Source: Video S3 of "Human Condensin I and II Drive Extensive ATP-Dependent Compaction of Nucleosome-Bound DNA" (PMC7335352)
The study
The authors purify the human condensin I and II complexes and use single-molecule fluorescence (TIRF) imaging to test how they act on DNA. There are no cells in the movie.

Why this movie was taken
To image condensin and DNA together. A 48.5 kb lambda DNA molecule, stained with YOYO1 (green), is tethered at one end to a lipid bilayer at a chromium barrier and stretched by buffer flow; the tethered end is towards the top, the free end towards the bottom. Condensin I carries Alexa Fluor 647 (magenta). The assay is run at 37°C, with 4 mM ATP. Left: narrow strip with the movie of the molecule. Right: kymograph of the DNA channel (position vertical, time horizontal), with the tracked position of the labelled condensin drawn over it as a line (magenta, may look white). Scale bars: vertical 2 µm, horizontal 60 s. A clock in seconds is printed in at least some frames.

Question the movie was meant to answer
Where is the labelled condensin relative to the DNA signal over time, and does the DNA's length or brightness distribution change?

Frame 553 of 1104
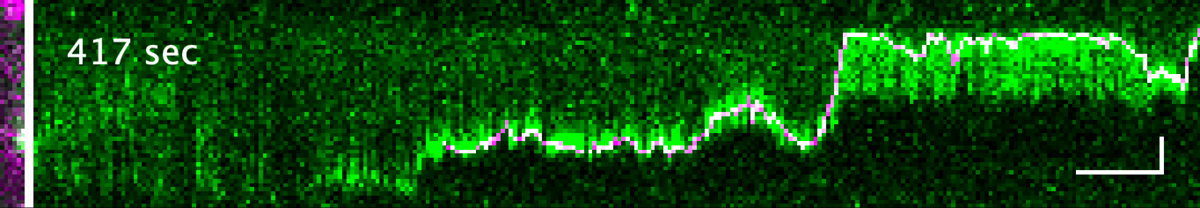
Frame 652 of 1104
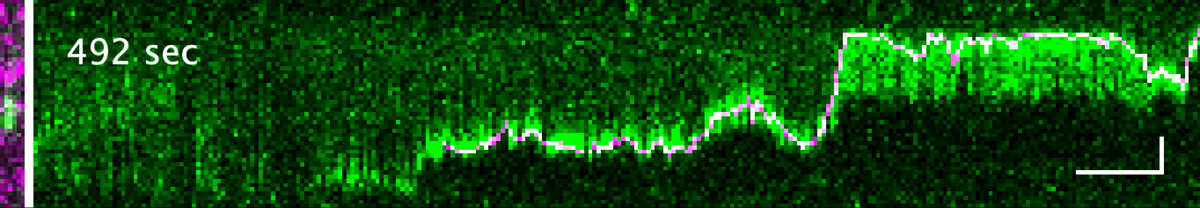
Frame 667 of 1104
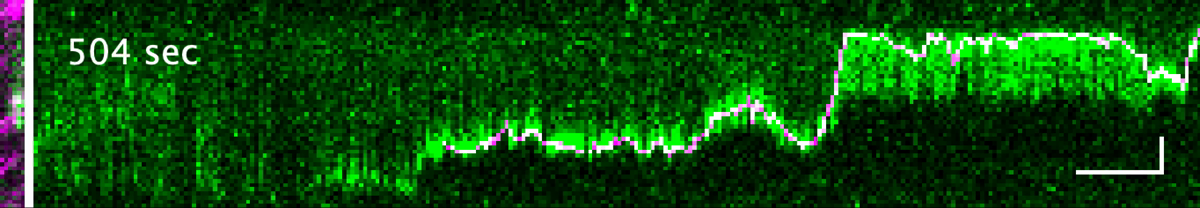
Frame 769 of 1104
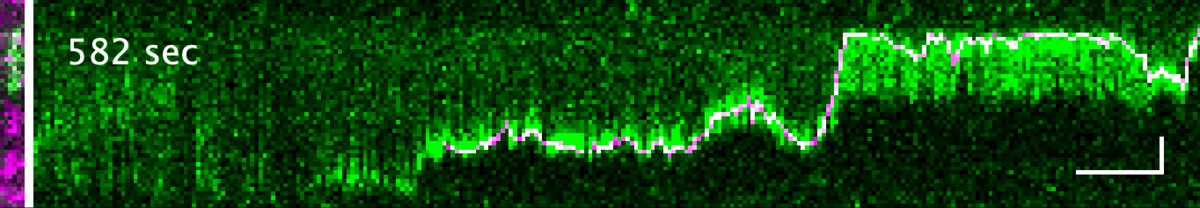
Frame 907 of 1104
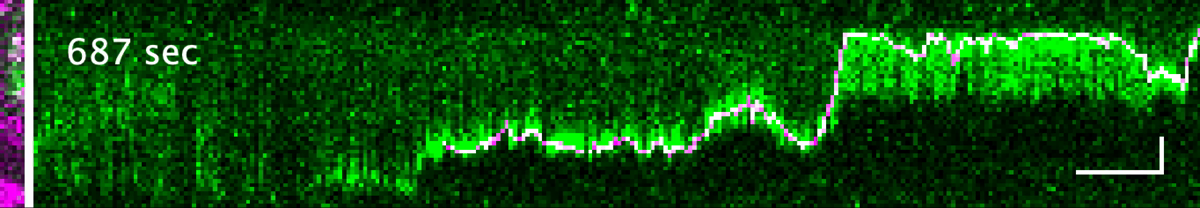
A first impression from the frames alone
Condensin I appears to accelerate as it nears the tether, the reverse of simple drag-limited reeling. Seen: the track leaves its low point near 549-558 s along a shallow slope and becomes nearly vertical just before reaching the tether end. The strips agree: condensin covers roughly 2-2.5 µm by 570 s, then roughly 3 µm or more by about 579 s. DNA is left trailing downstream, and its outer edge retreats about half as far as condensin. That two-to-one ratio is the geometry expected if one strand is reeled in from the tether side into a flow-stretched loop. Known: condensin slows under sub-piconewton tension, and growing trailing DNA should add drag. Inference: the run should slow but instead speeds up. A second motor may have joined, the complex may have left a paused state, a slack segment may have been taken up, or flow may have fallen during the run. The trailing edge argues against pure recoil.

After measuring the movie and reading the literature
Condensin track steepens mid-run; faster motor unproven
In one run of one molecule the drawn condensin track roughly doubles its speed on the way to the DNA's tethered end, but the DNA brightness is too noisy to say whether the motor itself reeled DNA faster.

The test that would settle this, reeling rate in base pairs against position, was tried and did not decide it; the flow control cannot be run because the file holds no neighbouring DNA. What follows is one run of one molecule.

Condensin I sits on a flow-stretched DNA held at one end. After a plateau and a backslide it runs to the tether, leaving a tail of DNA downstream. The first reader saw the track steepen and asked why it speeds up when drag should slow it.

The steepening is in the drawn track. From about 551 to 578 s it moves 25.5 pixels. Two speeds, 0.20 then 0.38 µm/s on the movie's clock, fit far better than a pause followed by one speed, and the molecule's own jitter did not match that gain in 16 overlapping windows. The change falls mid-run, not at the tether. Once a one-column offset is corrected, labelled condensin is detectable along the track.

The DNA does not say whether the motor changed. Mass in the bright block rises 3.8±1.4 and later 4.1±1.6 kb per frame: a straight line fits, but a doubling is not excluded. The DNA's leading edge goes against the ordinary reading. Its apparently constant speed depends on a bad fit at frame 190; without it, the edge steepens as the track does. The tracked point also shifts only about 2 pixels relative to that edge, too little to make the effect.

The two-to-one ratio of condensin to outer edge holds late (2.06) but not early (1.25), as for a compact punctum opening into a flow-stretched loop. The tail is about three times as bright per pixel as bare DNA, which argues against release. Stretching of the remaining upstream strand could hide early reeling; that is inference.

Speeding up is not a rule: of three other condensin I approaches, one re-accelerates and two slow, and one condensin II run slows. Fig S2 shows both shapes.

The paper plots this trace as Fig 4A and averages speed over line segments. Both phases lie within its published spread. Movie and figure time scales differ, about 3 against 5.1 s per frame, so absolute speeds are uncertain 1.7-fold. The nearest other result, slowing as tension rises on held DNA, has the opposite trend.

Verdict: the track's slope change is seen; its cause is untested. I favour ordinary reeling at about 45%, with a true rate change of one motor at about 35%. Nothing here shows a second motor. Low interest.

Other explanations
1) True rate change of one condensin (state change or ordinary speed fluctuation), about 35%. For: two-speed track, leading edge without frame 190, speed changes in both directions in other runs. Against: no curvature in block mass, a weak test.
2) A second condensin joins, about 8%. For: two bleaching steps in 8 of 29 complexes and unlabelled protein present. Magenta is 37.5 on the plateau, 30 in the run, 55.5 late at the barrier. Against: no step during the run; TIRF depth near the barrier is unknown, so the late rise is ambiguous.
3) Slack uptake or recoil, about 4%. Against: a tail of about 92 per px persists, three times a bare strand of about 30.
4) Flow drop, about 3%. The outer edge stays put afterwards; a brief dip is untestable.
5) Tracker smoothing or interpolation, about 5%. Plateau steps have lag-1 correlation +0.17, which suggests smoothing; against, magenta follows the track and the stop is sharp.
The premise that drag must slow the run is itself untested here, as tension was not measured.

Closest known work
Nearest: PMC7335352 (opened), same trace in Fig 4A; trailing loop and a broad speed spread reported. Left as new: only the unremarked mid-run slope change in this one run.
PMC7316503 (opened, passages): condensin loops in Xenopus extract slow as more DNA is reeled and tension rises. Differs: opposite trend, held DNA, extract.
PMC10132971 (opened, passages): Smc5/6 about 1 kb/s, force dependent, stalls near 0.5 pN, cites 0.5 pN for condensin; gives rate-versus-time from loop brightness, the conversion needed here. Differs: double-tethered DNA, other complex.
PMC9122525 and PMC5709735: abstracts only.
In 5 searches no paper was seen that describes speeding up on approach to a flow tether; that is a limited search.

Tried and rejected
Magenta without lag correction suggested an interpolated track; withdrawn after the one-column lag was found. Upstream brightness as a kb scale was dropped because rows above the barrier read about 22 against 24 for the strand. That same baseline inflates the 'conserved' total (low 1384, run 1415, barrier 1386), so conservation is not independent evidence, and the 24 kb upstream estimate assumes it. Display clipping may also lower the mass of the compact punctum; not tested. Constant speed of the DNA leading edge, used in my first version, is withdrawn because it rests on the frame-190 misfit. A track shift inside the punctum as main cause is also withdrawn (about 2 px of 25.5). Bleaching steps could not be counted.

